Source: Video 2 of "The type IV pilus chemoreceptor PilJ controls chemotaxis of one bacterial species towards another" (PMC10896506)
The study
The authors film Pseudomonas aeruginosa, which moves over surfaces by extending and retracting type IV pili (twitching), alone or with Staphylococcus aureus. They compare wild type with mutants in a putative pilus chemosensory pathway (Pil-Chp) to test what the pathway does in surface movement.

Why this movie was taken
It is the wild-type coculture reference for the mutant movies. The two species were mixed 1:1 and placed between a glass coverslip and an agarose pad of minimal medium. S. aureus cells are cocci; P. aeruginosa cells are elongated. Single-panel phase contrast, 100x oil objective, no fluorescent marker. Images were taken every 1 s; the movie shows every 40th, so frames are about 40 s apart. The printed clock runs from 4:00:01 to 5:15:20 (h:min:s), about 75 min; the caption instead says 1 h 45 min, starting three hours post-inoculation, so the clock's zero point is unsure. Scale bar 10 µm. The strain is probably PA14, not stated in the caption.

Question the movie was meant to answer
How do wild-type P. aeruginosa cells move over time when S. aureus is nearby, singly or in groups, and is there any preferred direction?

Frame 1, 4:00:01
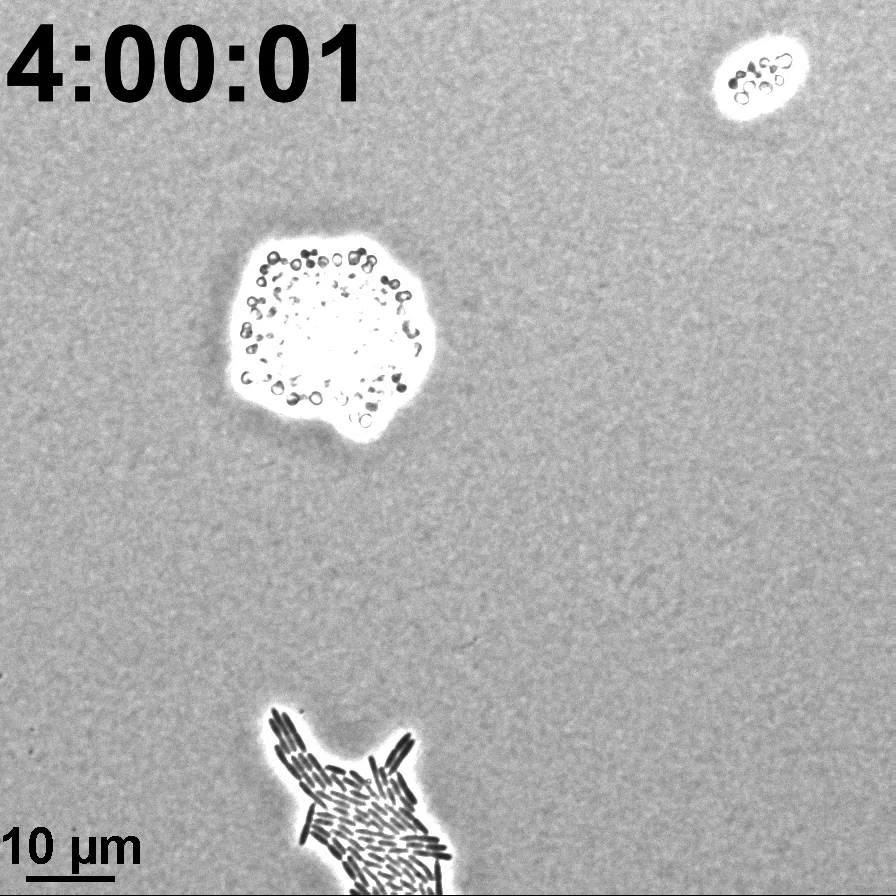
Two species share a thin space between glass and agarose, and the experiment asks whether one steers the other. S. aureus has no pili for twitching or flagella, so its cocci divide and stay as clusters. P. aeruginosa rods pull themselves along with polar type IV pili: PilB-powered extension, attachment, then PilT-powered retraction. In other work, the Pil-Chp pathway senses through the receptor PilJ and signals through the kinase ChpA to PilG and PilH, adjusting pilus activity, cAMP and reversals. Earlier coculture studies also found that secreted S. aureus factors draw P. aeruginosa in. This wild-type movie sets the reference for mutants in that pathway.

At the start, the species are still apart. A coccal colony about 20 µm across sits roughly 30 µm from the nearest rods, with a smaller cluster farther off. Its interior is washed out, probably by halo from crowded or stacked cells, while individual cocci remain clear at its rim. The P. aeruginosa cells form a tightly packed raft, with two fingers of aligned rods projecting from the side facing the colony and no separated single rods. Those fingers could reflect collective twitching or growth pressure. One frame cannot show motion, and the raft's far side is out of view, so directional bias remains untested.

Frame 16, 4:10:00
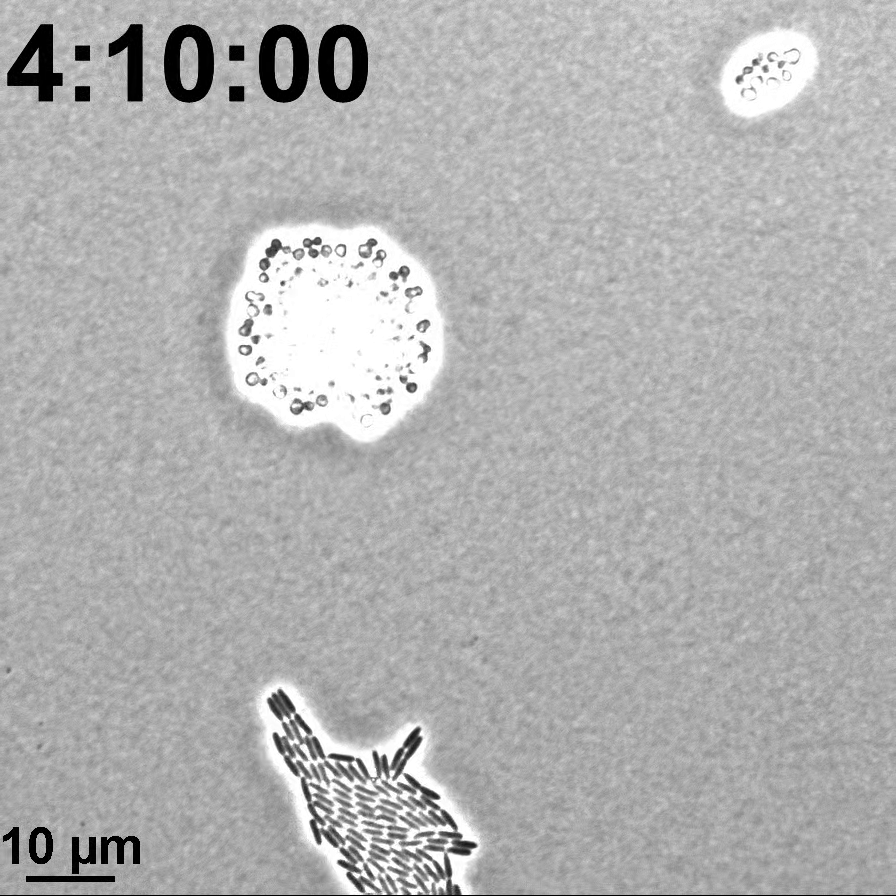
Both species are mainly growing in place, and *P. aeruginosa* shows no clear twitching toward *S. aureus* yet. The coccal colony widens by about 5%, with the rim cocci carried outward as a connected ring, as expected when dividing cells push their neighbours and stay attached. The *P. aeruginosa* raft also spreads: its longer finger gains roughly 2 µm, and its flank opposite that finger bulges by a similar amount. The shorter finger barely advances once the slight shift of the whole field is discounted.

At about 0.2 µm/min, this is far slower than twitching rods usually move in other work. Growth pressure therefore now seems the likelier cause of the fingers, with rods elongating and sliding along one another, although weak pilus pulling at the tip remains possible. The sideways bulge argues against a strong bias toward the cocci. No rod has left the raft, so either the rods have not responded to any *S. aureus* signal, or cell-to-cell cohesion is still holding them together.

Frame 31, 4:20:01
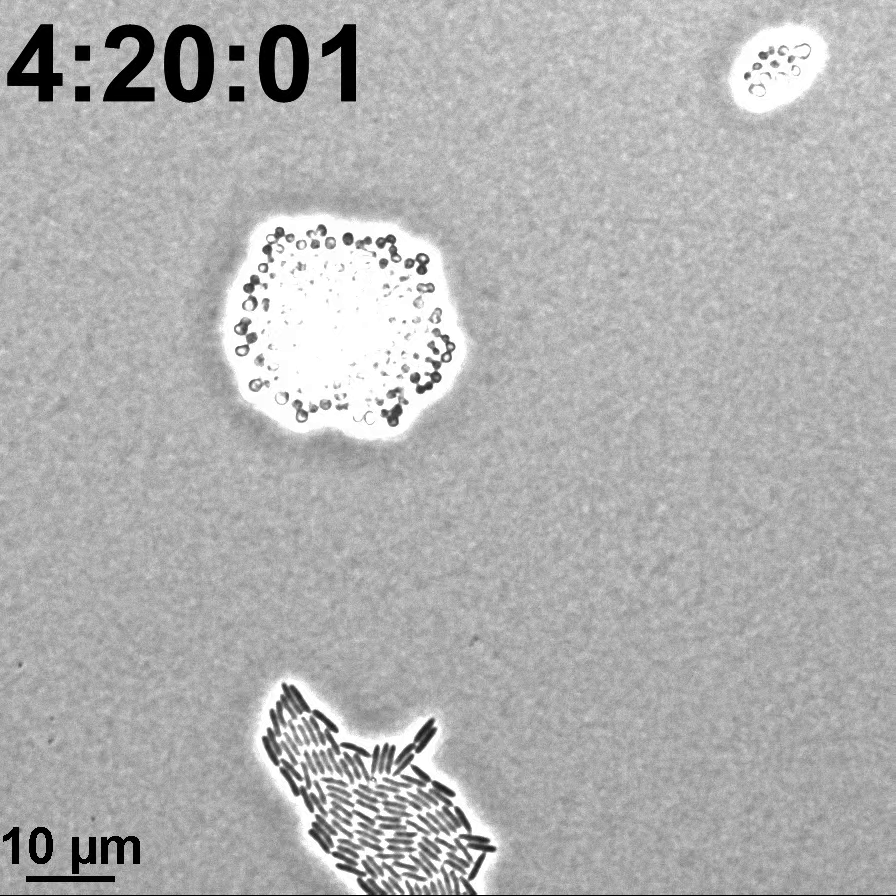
The *P. aeruginosa* raft now spreads by rearranging its rods, still without migrating toward *S. aureus*. The longer finger turns from a narrow column two or three rods wide into a broad lobe, while its tip hardly advances once field shift is discounted. Most of this happens between about 4:13 and 4:17: the aligned tip rods splay, then rods settle side by side behind them. That fits a growing column that buckles and releases stored pressure, but the burst is quicker than steady elongation, so short pilus pulls could contribute. No rod detaches, so the raft shows no clear directional response yet.

The coccal colony also expands unevenly. Around 4:14, a group of cocci abruptly becomes distinct along one stretch of rim, followed by smaller groups elsewhere. Because these changes are local, a whole-field focus shift is unlikely; crowded cocci are probably being squeezed outward from stacked layers as division continues.

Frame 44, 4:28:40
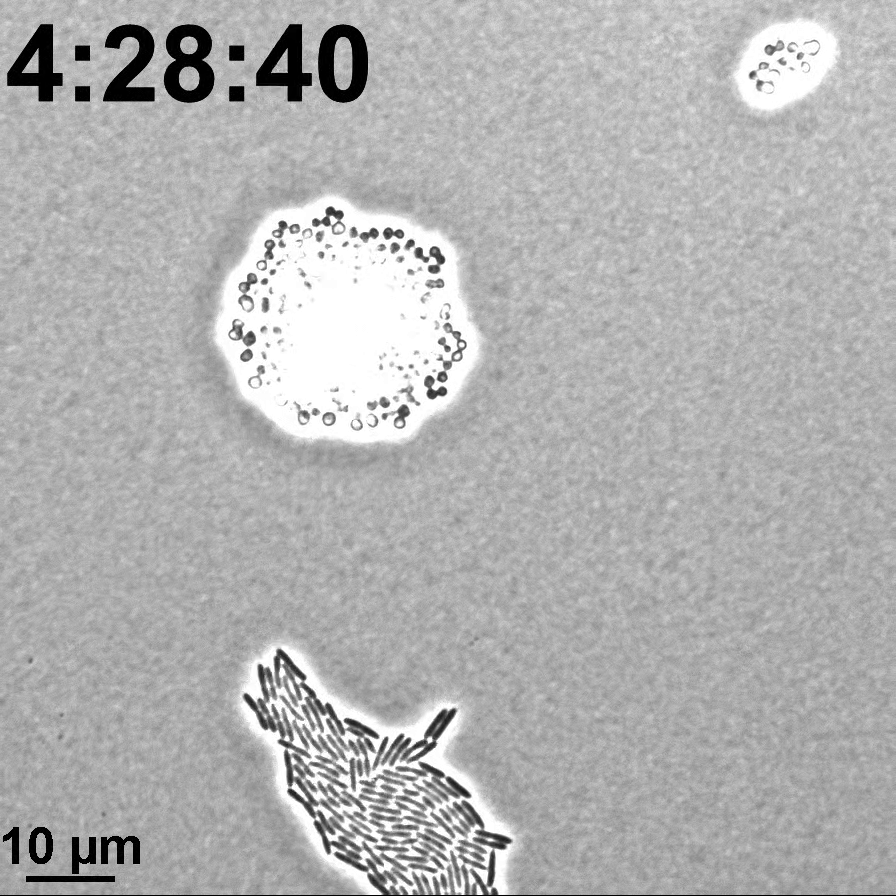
The *P. aeruginosa* raft now advances more clearly, and its fastest step comes from a few rods at the longer finger's tip. With field shift discounted, that tip gains about 3 µm, narrowing the gap to the cocci to roughly 26 µm. Most of the gain comes between about 4:24 and 4:26, when one edge rod slides about 2 µm past its neighbours. The tip then holds, and near the end a rod on the outer flank pivots outward.

Such local stop-and-go motion fits brief pilus pulls held in check by cohesion, though sudden release of growth pressure could look the same. The advance brings rods closer to *S. aureus* but does not show steering: the long finger leans to one side of the colony, while the short one gains 1–2 µm along a line passing the other side. No rod has left.

The coccal colony widens by about 8%, with a small group of cocci bulging from the rim away from the raft, as continued division would produce.

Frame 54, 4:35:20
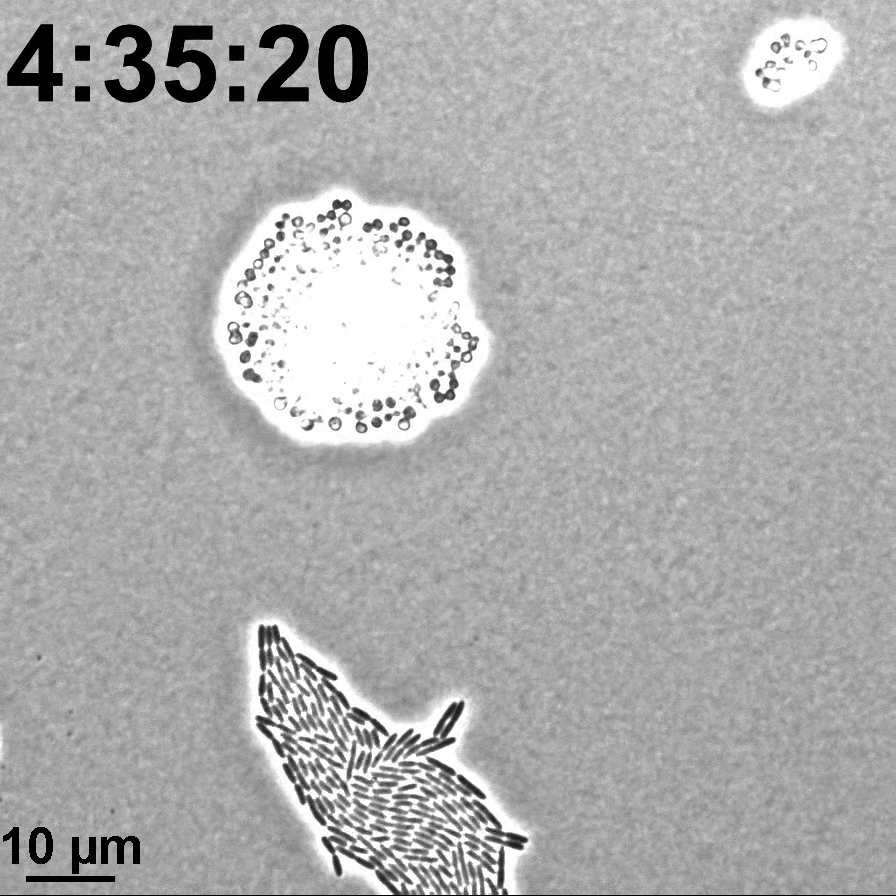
The *P. aeruginosa* raft's longer finger advances by relay: one rod pulls ahead, then its neighbours draw level. The splayed tip first partly closes, and flank rods swing inward, out and back again. By 4:31:20 a single rod leads, having gained about 2 µm in 40 s, and it then slips back by nearly 1 µm. Three parallel rods stand abreast by 4:34, stagger briefly, and are level again by 4:35:20, still attached. This quick advance, slip and realignment suits intermittent pilus pulls better than growth pressure alone, with side-to-side adhesion probably restraining the leader.

The leading rods' axis now points onto the near side of the coccal colony, roughly 23 µm away. That could be early steering, but the tip has also shifted sideways by nearly 3 µm, the short finger has stalled, and a rod now juts from the opposite flank, away from the cocci. Motility is therefore better supported than directional bias.

The coccal colony widens by about 5%, consistent with continued division.

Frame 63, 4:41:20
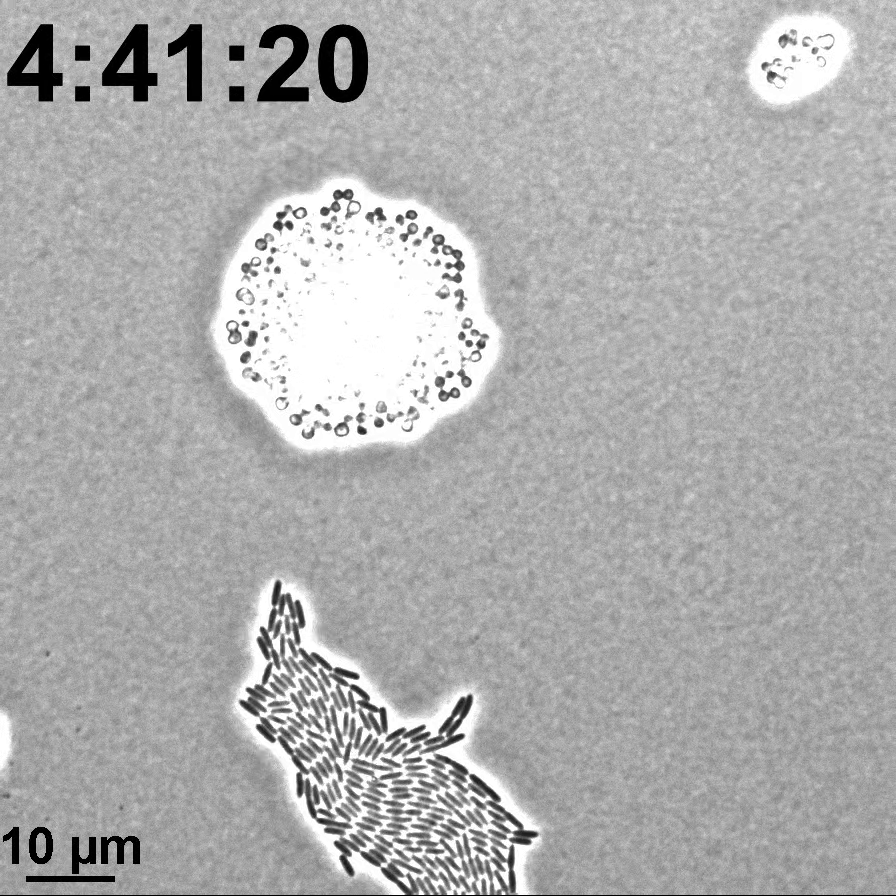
The *P. aeruginosa* finger makes its clearest advance so far, in a short burst that a single rod leads. The three rods abreast barely move at first, then the tip gains about 1 µm by 4:37 and roughly 3 µm more in the 40 s before 4:38:40, after which it holds. One rod now leads by part of its length, with others strung behind in a neck two or three rods wide. That speed, with a sudden stop, fits pilus retraction by the front rods better than steady growth pressure; cohesion, or loss of pilus grip, probably halts them.

The burst narrows the gap to the cocci to about 17 µm, and the leader still points at the colony, so the case for attraction strengthens. It is not yet decisive. The rod jutting from the raft's opposite flank breaks free on the side away from the cocci: at 4:38:00 it lies about 2 µm clear of its neighbours, and by 4:38:40 it is back against them. A round trip that quick cannot be growth; it probably reflects pilus pulls in opposite directions, and shows that rods can already detach, if only for a moment. From about 4:40 several outer-flank rods also fan out sideways, past the colony, while the short finger stays stalled.

The coccal colony widens by about 5% without visible disruption.

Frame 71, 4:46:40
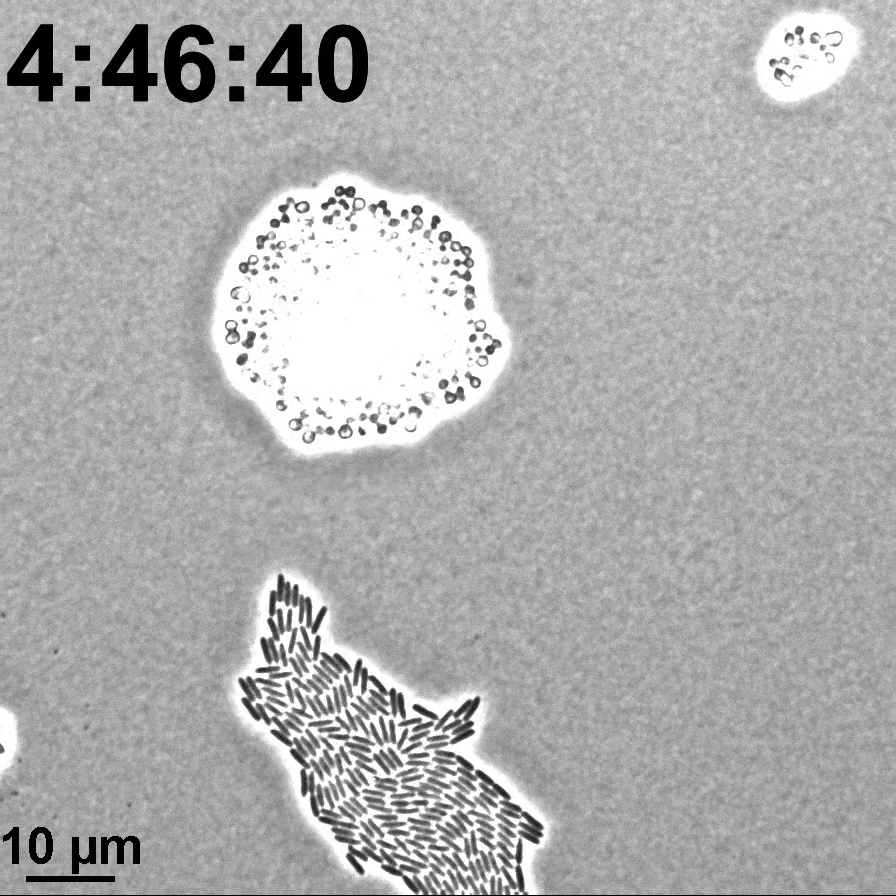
The *P. aeruginosa* finger pauses and widens behind its leader rather than lengthening, so the relay repeats with more rods. The tip gains less than 1 µm, leaving the cocci roughly 16 µm away, but four or five rods now stand nearly abreast where one led. They get there by swivelling: around 4:44 a rod splays from the inner flank, two tip rods form a V by 4:44:40, and by 4:46:40 the front is mostly parallel again. Reorientation this quick, with little net advance, probably reflects pili pulling in differing directions while neighbours hold the rods in line.

Rods along the raft edge between the two fingers also become active. Several turn outward from about 4:43, and one lies loosely in the notch by 4:46 without leaving the raft. Activity on the colony-facing side is compatible with attraction, but these rods point in several directions and the short finger grows stubbier, not longer.

The coccal colony widens by about 4%, still intact.

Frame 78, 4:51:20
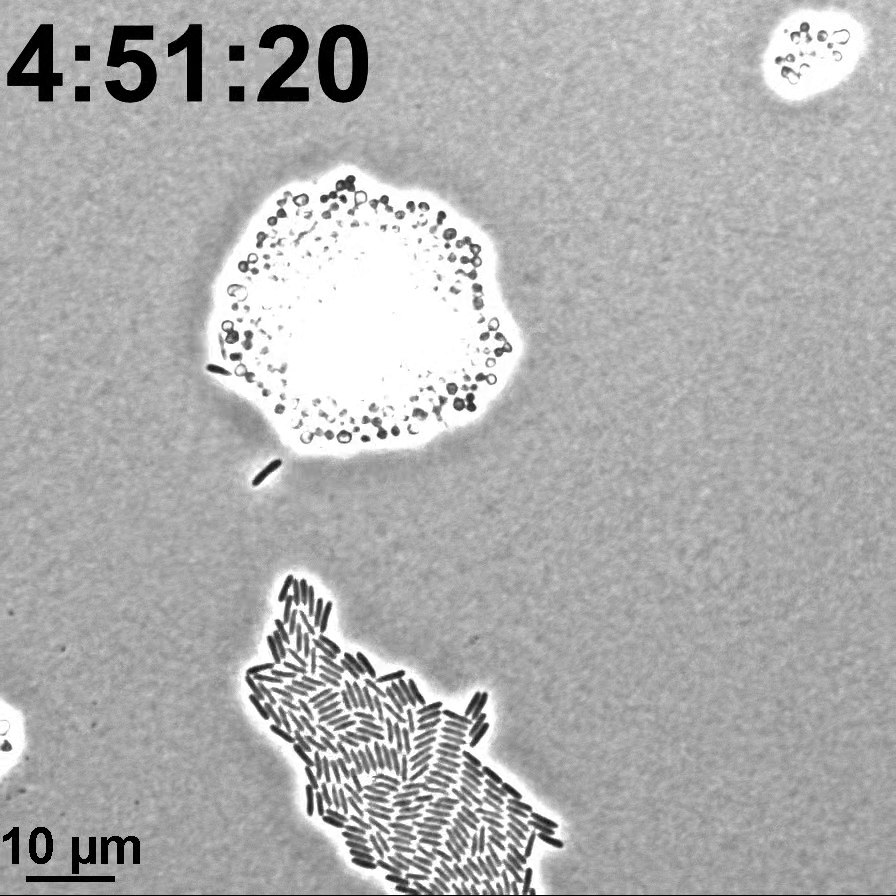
*P. aeruginosa* now switches from collective to single-cell twitching, and the first rods to leave the raft reach *S. aureus*. Two tip rods pull ahead by 4:48 with a third strung behind, bending the finger. By 4:48:40 one rod already stands end-on at the coccal rim and two are free in the gap. If the first arrival was the leader, it covered about 11 µm in 40 s. A second crosses 7–8 µm in the 40 s before 4:50, when two rods are at the rim and one is still in the gap. These speeds are far too fast for growth and fit repeated pilus retraction, although flagella are not visible either and cannot be excluded. The finger left behind is blunt again and still about 16 µm from the cocci, so cohesion was probably the main brake.

All three visible escapees reach or approach the colony, which is the best evidence yet for attraction, and an earlier coculture study reported the same shift from raft to single cells [PMC6910820]. The sample is small, though, and the finger already pointed that way.

After contact, rods move along the rim. By 4:51:20 one touches the flank and another sits just outside; the third is probably the faint rod half lost in the halo beside the first. The colony, about 5% wider, shows no breach.

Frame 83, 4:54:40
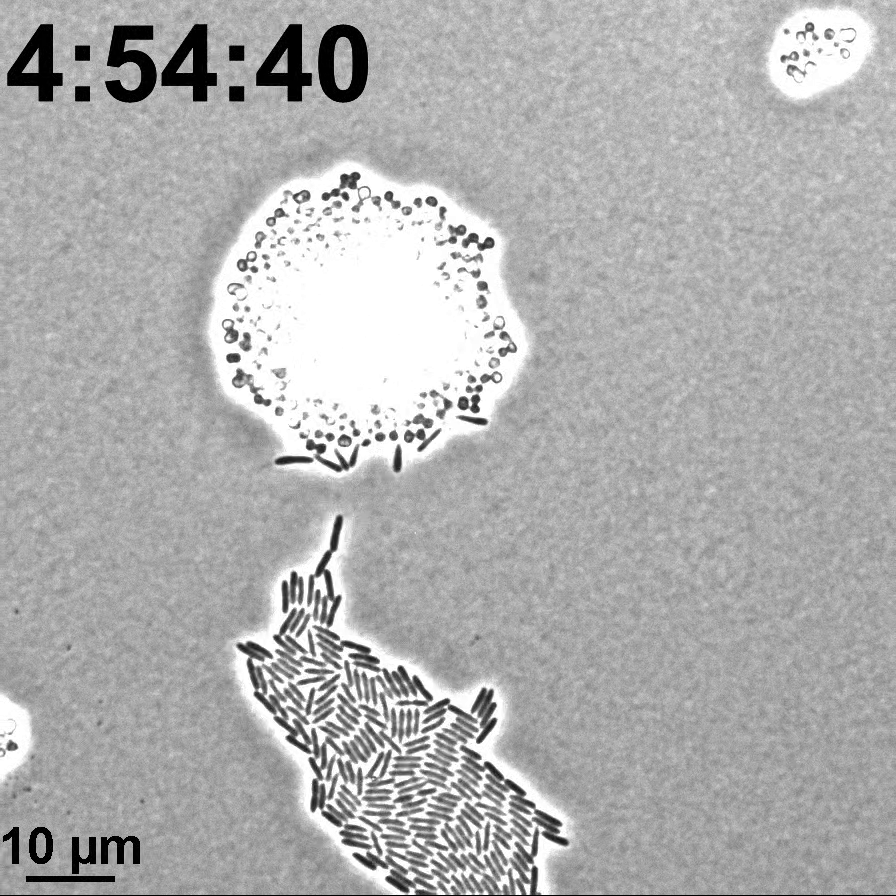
*P. aeruginosa* now accumulates at the *S. aureus* rim, as single-cell twitching continues and the raft feeds in more rods. Three rods occupy the near rim by 4:52, supporting the idea that the third escapee was hidden. About seven are there by 4:54:40, the sharpest rise coming after 4:53:20 as the trio at the finger's tip thins to a leader and follower. Some probably crossed then, though rods emerging from beneath the colony could add to the count.

The rods keep turning and sliding along the rim, and one lying just outside at 4:53:20 appears to rejoin it, so pili probably still pull after contact. Staying near the cocci fits attraction, but adhesion or fluid trapped around the colony could also hold them. The finger regains about 7 µm, its leader now roughly 8 µm from the cocci, while the short finger releases no rods. That favours directional bias, though the long finger also had a head start. The coccal colony barely widens and shows no clear breach.

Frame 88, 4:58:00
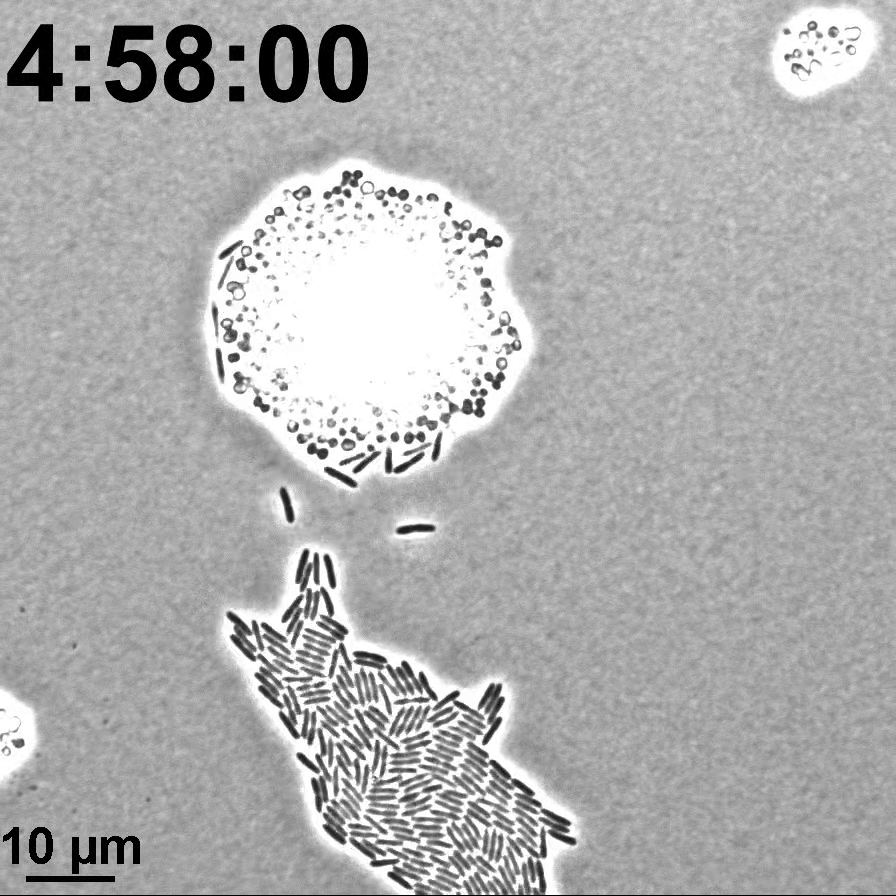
Single-cell twitching is now the main way *P. aeruginosa* reaches *S. aureus*, with the raft supplying rods in pulses. The finger's leader is free by 4:55:20. At 4:56:40 two rods occupy the gap and a third nears the rim; all probably reach it by 4:57:20, since the gap clears as the near-rim count rises. The front closes up again, and by 4:58 three rods stand abreast with another detached ahead of them.

Rim rods also spread sideways. One is far along the flank by 4:55:20, and four line it by 4:58, with about seven still on the near side. A flank rod jutting outward at 4:57:20 is gone from that position by 4:58, with rods lying flat nearby, so pili probably keep pulling rods around the cocci, without visible breach.

One lone rod weakens a strict homing view: from 4:56:40 it lies crosswise in the gap, motionless, perhaps without active pili or stuck to the surface. The stalled short finger still favours bias toward the cocci.

